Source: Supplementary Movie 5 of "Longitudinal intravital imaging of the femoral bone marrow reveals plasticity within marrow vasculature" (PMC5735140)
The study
The authors fix a small plate carrying a gradient refractive index (GRIN) lens to the mouse femur, so that the same region deep in the bone marrow of a living mouse can be imaged repeatedly by two-photon microscopy over months.

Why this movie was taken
It is part of the recordings of B-lineage cells in the femoral marrow, here 60 days after implantation, in a CD19:tdRFP mouse. B-lineage cells express tdRFP (shown green); blood vessels are labelled by intravenous Qdots (red). Left: fluorescence only. Right: the same view with computer-drawn cell surfaces and tracks. Cyan objects are RFP+ cells smaller than 500 µm³ (taken as B cells); yellow objects are presumably those larger than 500 µm³ (taken as plasma cells), though the available text does not define yellow, nor the one whitish object. Field of view about 150 µm across (triplet GRIN lens); 70 µm z-stacks were typically taken every 30 s. The printed clock runs from 0:00:00 to 0:43:30 (h:min:s). Scale bar length is not given in the available text.

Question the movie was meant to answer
How do RFP+ cells of different sizes behave over time in the femoral marrow?

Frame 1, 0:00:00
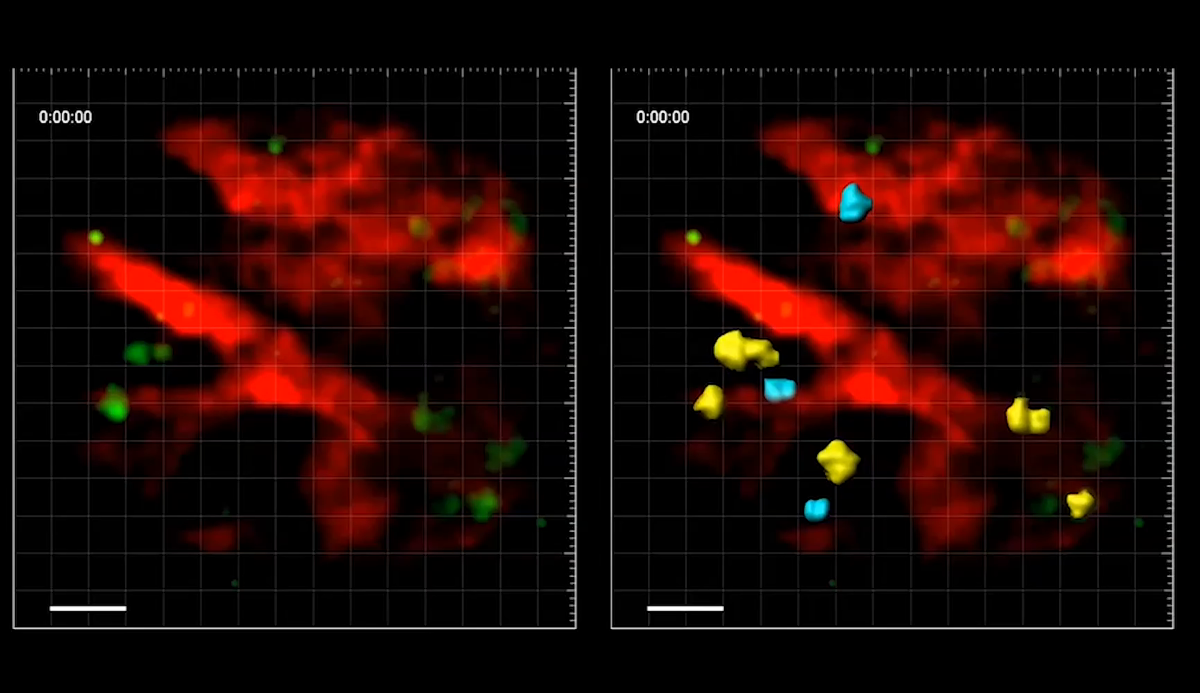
The femoral marrow here holds sparse B-lineage cells in the tissue between wide, branching blood vessels, whose lumens are filled by Qdots. From other work, precursors mature in this tissue beside stromal cells that make CXCL12 and other support factors, and recirculating B cells enter and leave through thin-walled sinusoids. Plasma cells home back to similar niches, where they can survive for long periods while secreting antibody. CD19-driven tdRFP is probably a Cre-activated lineage mark, which would keep plasma cells labelled even after CD19 itself falls. Plasma cells are larger because they carry an expanded secretory apparatus, so the study uses volume as a proxy: 500 µm³ is a sphere about 10 µm wide. The test is whether small and large cells differ in motility.

At time zero, an obliquely running vessel opens into a branch point, and a broad, mesh-like bed nearby is probably sinusoidal. Most large cells sit outside the lumens, some close to vessels; of three small ones, one overlaps the vascular bed, though projection cannot show whether it lies inside. One large object covers two adjoining RFP spots, so it may be two touching cells. Well-filled vessels indicate a perfused marrow, but motility cannot be judged yet.

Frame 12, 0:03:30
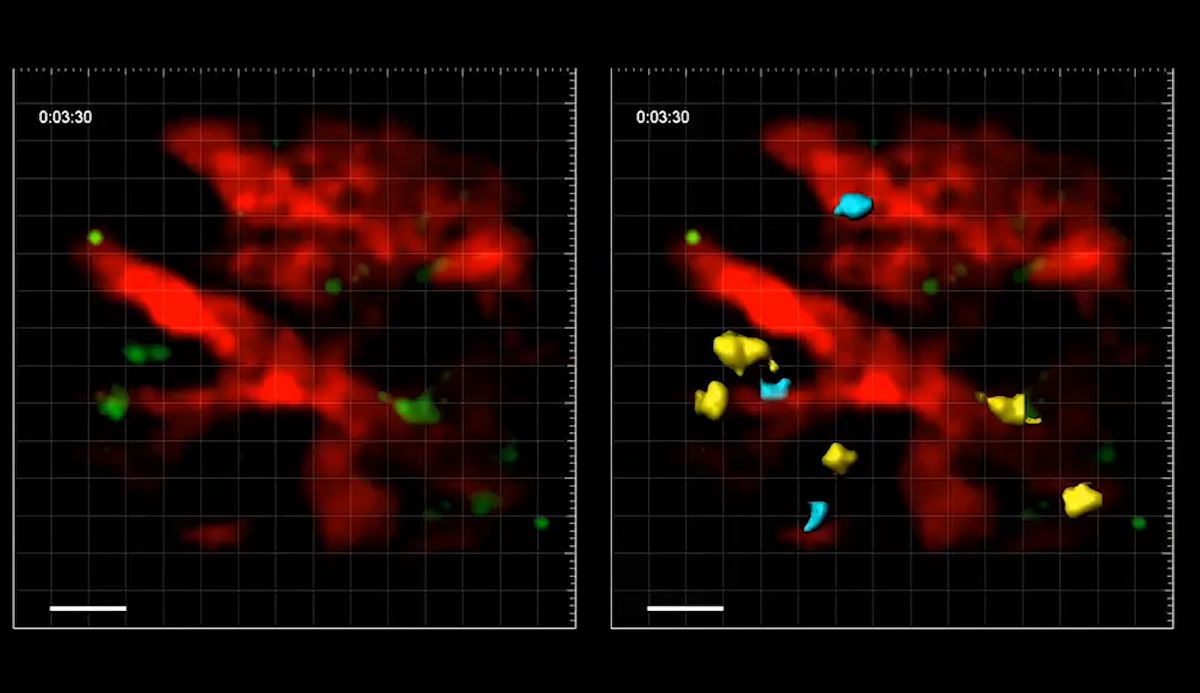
One cell in the large class is now displacing through the tissue, while most tracked cells hold their places. The cell beside the right-hand arm of the vessel branch stays put until about 2:00, then shifts roughly 7 µm toward the vessel within 30 s; by 3:30 it is drawn out along that path, with thin extensions at both ends. Its tdRFP signal shifts too, and the vessels and a bright spot at the oblique vessel's tip stay fixed, so tissue drift is unlikely. This is probably actin-driven crawling with a lagging rear, although two touching cells separating could look similar.

The other large cells and the three small ones wobble without clear net travel, consistent with retention by adhesion and local chemokine, but a few minutes cannot prove it. One large cell's drawn volume shrinks and recovers within minutes, probably through weak signal, so momentary size is an unreliable guide to identity. So far, large size does not preclude movement.

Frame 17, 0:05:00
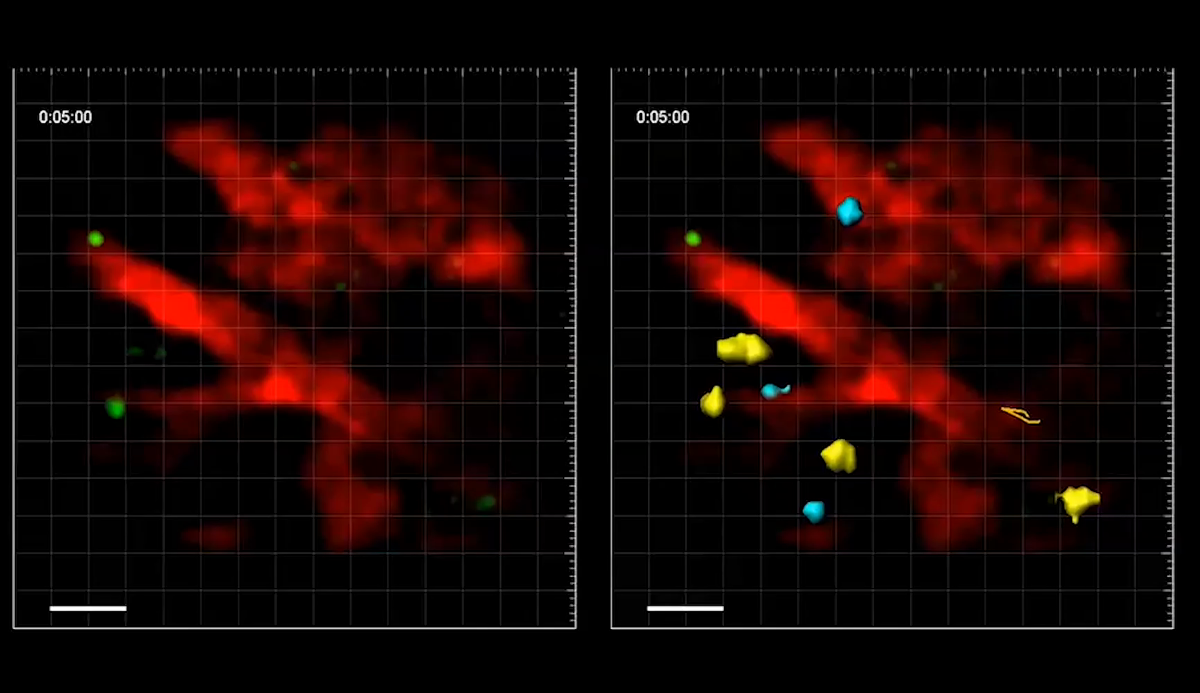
The mobile cell beside the right-hand vessel arm does not keep going toward the vessel. Its drawn body steps back several micrometres by 4:00, and at 5:00 only a short, doubled-back track of about 10 µm remains. That weakens my earlier reading of directed crawling; probing around an anchored rear, or a changing outline of touching cells, fits as well.

The cell's tdRFP fades from 4:00 and is essentially gone by 5:00. It may have moved out of the sampled depth, but several other RFP+ spots dim or vanish too, while the vessel pattern holds. Signal loss or a small axial shift is therefore at least as likely, and vessel entry or death cannot be inferred.

The other large cells stay within a few micrometres of their places, as retained cells would. The small cells change outline, and one shows a thin projection at 5:00, but none travels clearly. Small size has not yet meant greater motility.

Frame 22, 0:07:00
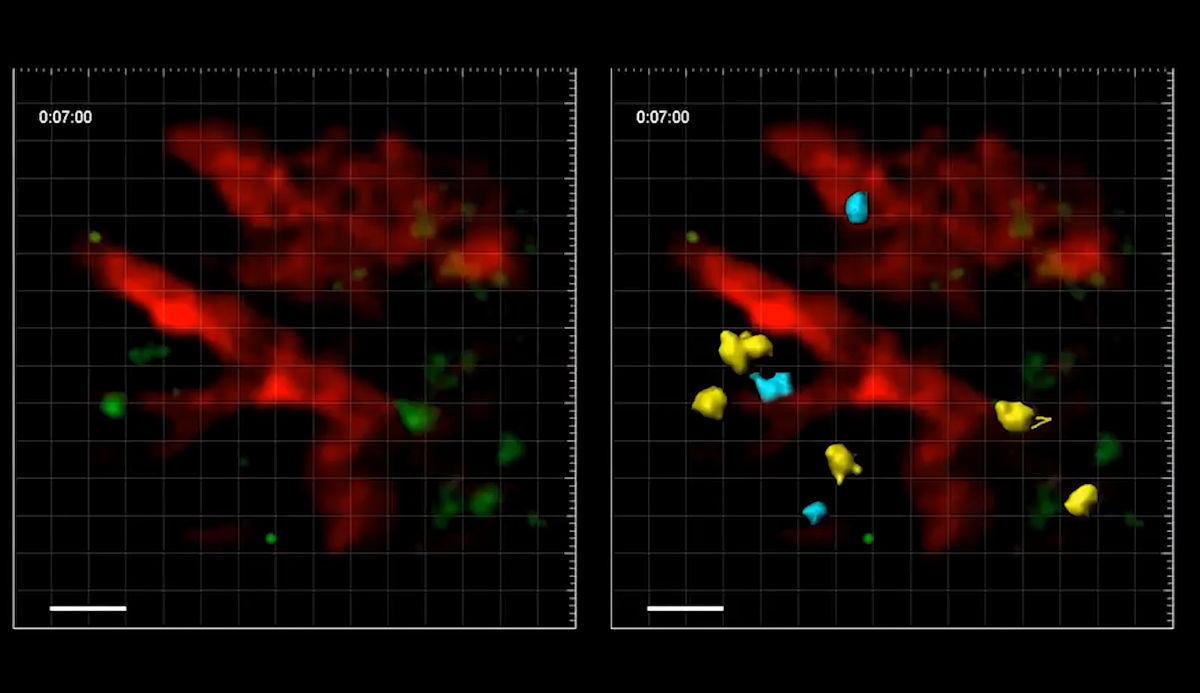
The large-class cell beside the right-hand vessel arm has survived its fading and is moving again. Its tdRFP returns by 5:30, displaced away from the vessel, and then travels back toward it. The body covers roughly 8–10 µm in 90 s, about half of that in the last 30 s, and ends near its earlier turning point. Because tdRFP moves with the drawn body, this strengthens the case for real crawling. The reversals suggest local patrolling, perhaps on stromal or vessel-wall contacts, rather than a committed exit into blood.

Several untracked RFP+ cells or fragments brighten nearby and across the neighbouring vascular bed within about a minute. Appearing together while the spot at the oblique vessel's tip dims, they fit a shift in sampled depth better than an influx of cells.

The other large cells, and all three small ones, remain near their places. The small cells' changing outlines rest on very weak tdRFP, so they are poor evidence of protrusion. The difference so far is between individual cells, not size classes.

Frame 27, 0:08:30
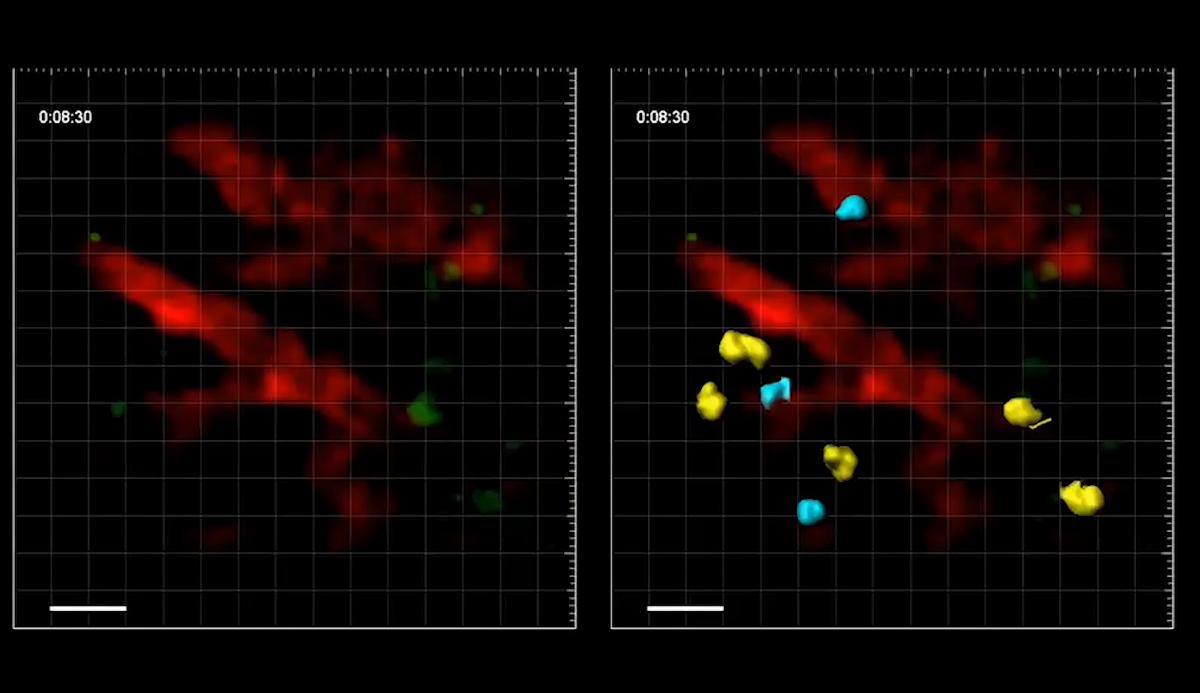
The large-class cell beside the right-hand vessel arm is probing in place rather than crossing into the vessel. Its tdRFP stretches toward the arm by 7:30, a drawn point persists there at 8:00, and by 8:30 the body is compact again, within a few micrometres of where it started. Extension without net advance probably means protrusions that fail to win firm traction while the rear stays held by local adhesion. A neighbouring RFP+ cell overlaps part of the outline, so some of the stretching may be shared signal.

The other large cells and all three small ones stay near their places, which extends the picture of retention in both size classes.

Many RFP+ cells brighten around 8:00 and dim by 8:30. Qdot signal meanwhile falls in every vessel at once, continuing a gradual decline that has more than halved it at the branch since time zero without moving the layout. A general loss of light, or a change in sampled depth, explains this better than cells leaving or vessels closing. Because the lower right large cell's drawn body swells as its tdRFP dims, that growth is unlikely to be real.

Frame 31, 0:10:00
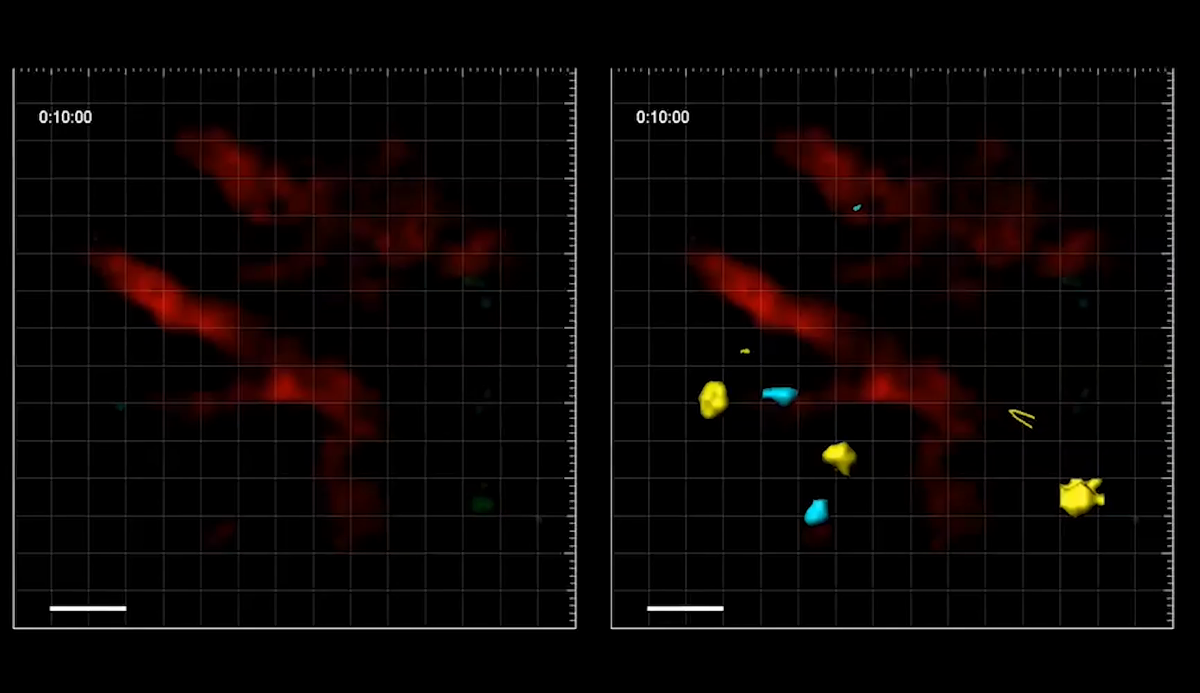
The large-class cell beside the right-hand vessel arm makes one more short excursion, this time away from the vessel. By 9:00 its tdRFP and drawn body have shifted together by about 3–4 µm, and the body is stretched with a point still facing the vessel. This fits back-and-forth probing with a trailing attachment. The cell is lost at 9:30, so what it does next is unknown.

It is not alone: tdRFP fades across the field, and by 10:00 the paired large object and the small cell over the upper vascular bed are reduced to specks. Qdot signal falls further in all vessels, and their layout has not moved sideways. A progressive loss of light through the optics, or of focus, is the likeliest cause, rather than simultaneous exit or death. The apparent thinning of the oblique vessel comes with that dimming, so it is not evidence of constriction.

The other large cells and two small cells hold their places, so retention still spans both classes. The lower right cell's ragged outline comes with fading tdRFP and is weak evidence of protrusion.

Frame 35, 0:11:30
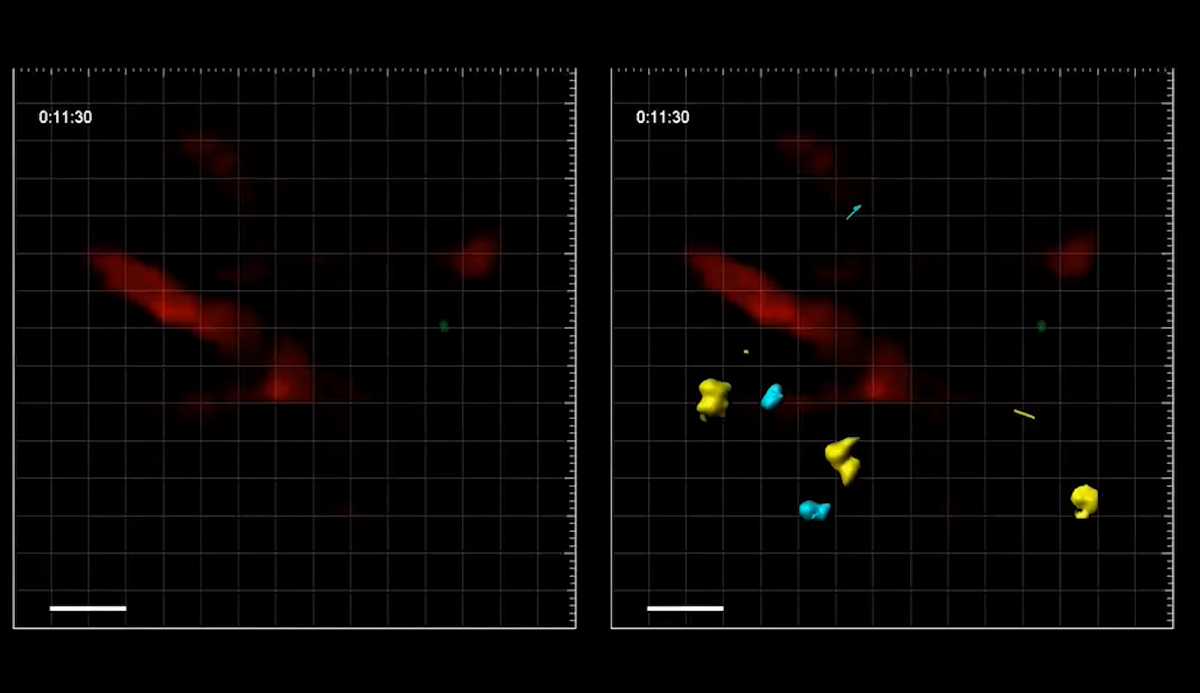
The marrow's retained B-lineage cells still show no net travel, but the signals that report on them have almost gone. By 11:00 every vessel keeps only a fraction of its starting Qdot signal, and the fainter beds drop out first. Between 11:00 and 11:30 the right-hand arm and mesh-like bed fade further, while the oblique vessel and an isolated vascular patch hold or brighten slightly. Stalled flow should leave Qdots trapped in the lumens, and tdRFP fades too, so a general loss of light, with some late change of focus or tilt, is likelier than shutdown; local vessel collapse is not excluded.

The small cell over the upper bed regains a full outline at 10:30, then thins and is lost by 11:30. Its return in place weakens any case that it had left into blood. The large cell below the branch looks branched, then compact, then two-lobed within a minute, with almost no visible tdRFP, so this is not convincing protrusion or division.

The mobile cell and the paired large object remain unseen; the former's shortening track records past movement only.

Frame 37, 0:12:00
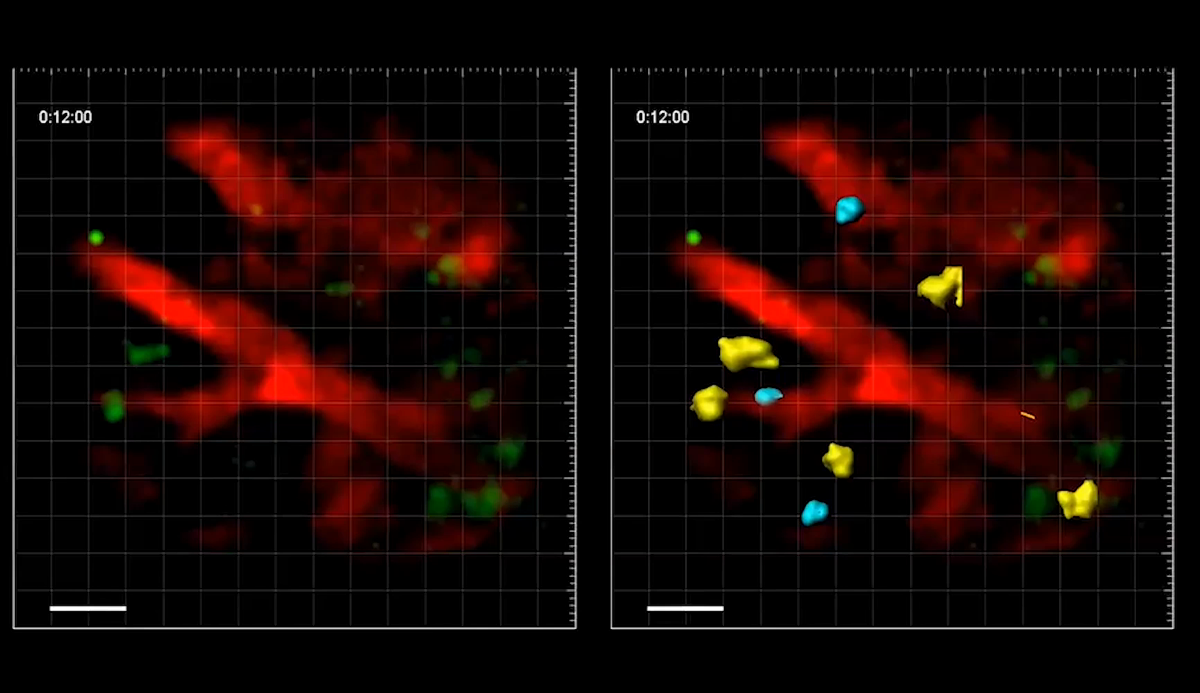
The marrow's vessels are open after all. Within 30 s Qdot signal returns to the descending vessel, both arms of the branch and the mesh-like bed, in their earlier layout. Restored flow could refill lumens that fast, but it would not relight extravascular cells, and tdRFP returns at the same time. A slow fade of both signals and their recovery together within one interval suggest that light or focus was restored, perhaps by the operator, which makes the local collapse I left open at 11:30 unlikely.

The cells reappear largely where they were lost. The small cell over the upper bed has a full outline again, and the paired large object regains its body and tdRFP at the site of its last speck. Both therefore look retained through the gap.

A large object below the mesh-like bed, absent at 11:30, overlies a faint RFP+ spot. Its sharply flat side is a drawing limit, so this is probably re-detection rather than arrival. The mobile cell's track has no body attached; none of the RFP+ cells nearby can be matched to it.

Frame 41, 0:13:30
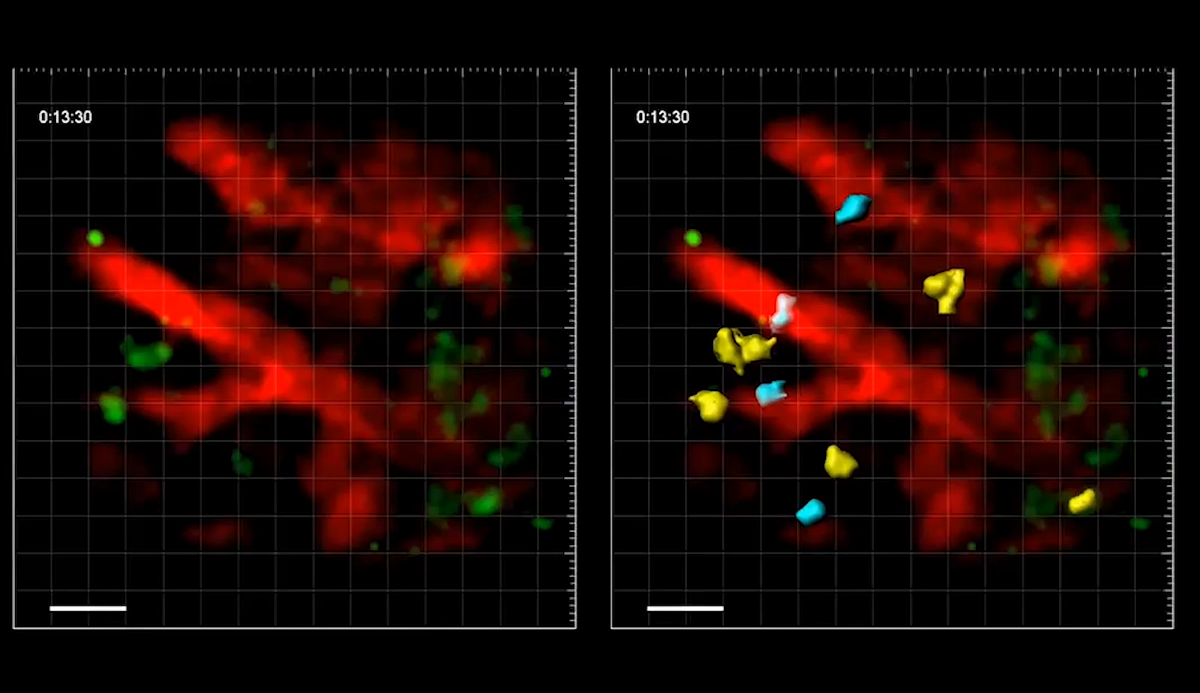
The retained B-lineage cells keep their places for another 90 s while the main vessels stay filled, supporting recovery of the view rather than renewed flow as the explanation at 12:00. The large cell below the branch now has visible tdRFP beneath its drawn body, so it looks like a real resident cell.

A whitish object of undefined class appears over the oblique vessel at 12:30 and stays within a few micrometres through 13:30. A small tdRFP spot lies beneath it inside the vessel's outline, clearest and elongated at 13:00, and an RFP+ spot was already at this site in the first 30 s of the recording. It is therefore probably a resident cell newly detected rather than an arrival. A cell free in flowing blood would be swept away, so this one may be adhering to the vessel wall or lying above or below it.

The paired large object's brief spike and changing spurs are not convincing protrusions. RFP+ signal along the right side brightens, dims and brightens again, unlike steady recruitment. The lower right large cell's drawn body shrinks although its tdRFP remains bright, again making momentary volume a poor guide to class.

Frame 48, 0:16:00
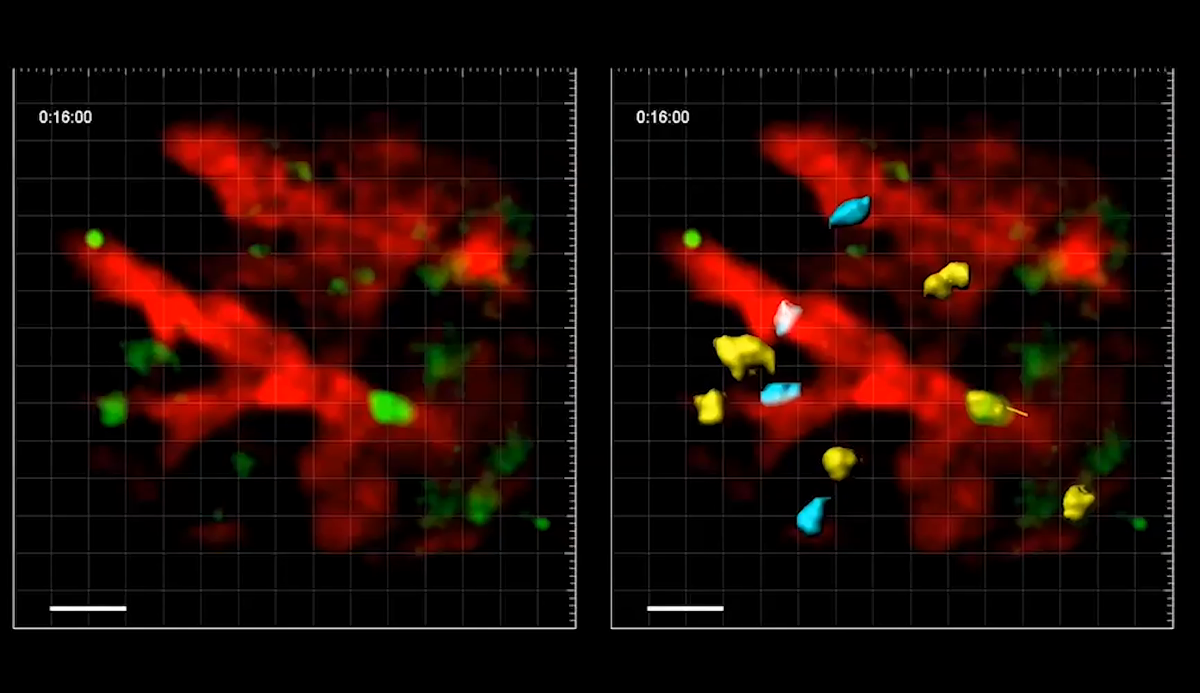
An RFP+ cell of the large class crawls from the tissue to the right-hand vessel arm, the clearest directed movement so far. Its tdRFP probably corresponds to the cell brightening outside the arm at 14:00. By 15:00 it is stretched about 15 µm toward the vessel, at 15:30 the front is bright with the rear still trailing, and by 16:00 the rear has caught up in a compact body over the arm. That sequence fits a protruding front that wins traction, then a contracting rear. Its track is about 10 µm long, while vessels and the other tracked cells hold place, so drift is unlikely. It may be the earlier prober, but the gap in detection leaves identity open. Projection cannot separate wall contact from entry into the lumen, and its brightening may partly reflect depth.

The whitish object turns pale cyan at 15:30, so it is probably a small-class cell whose surface blends with Qdot signal. It and the other small cells remain local.

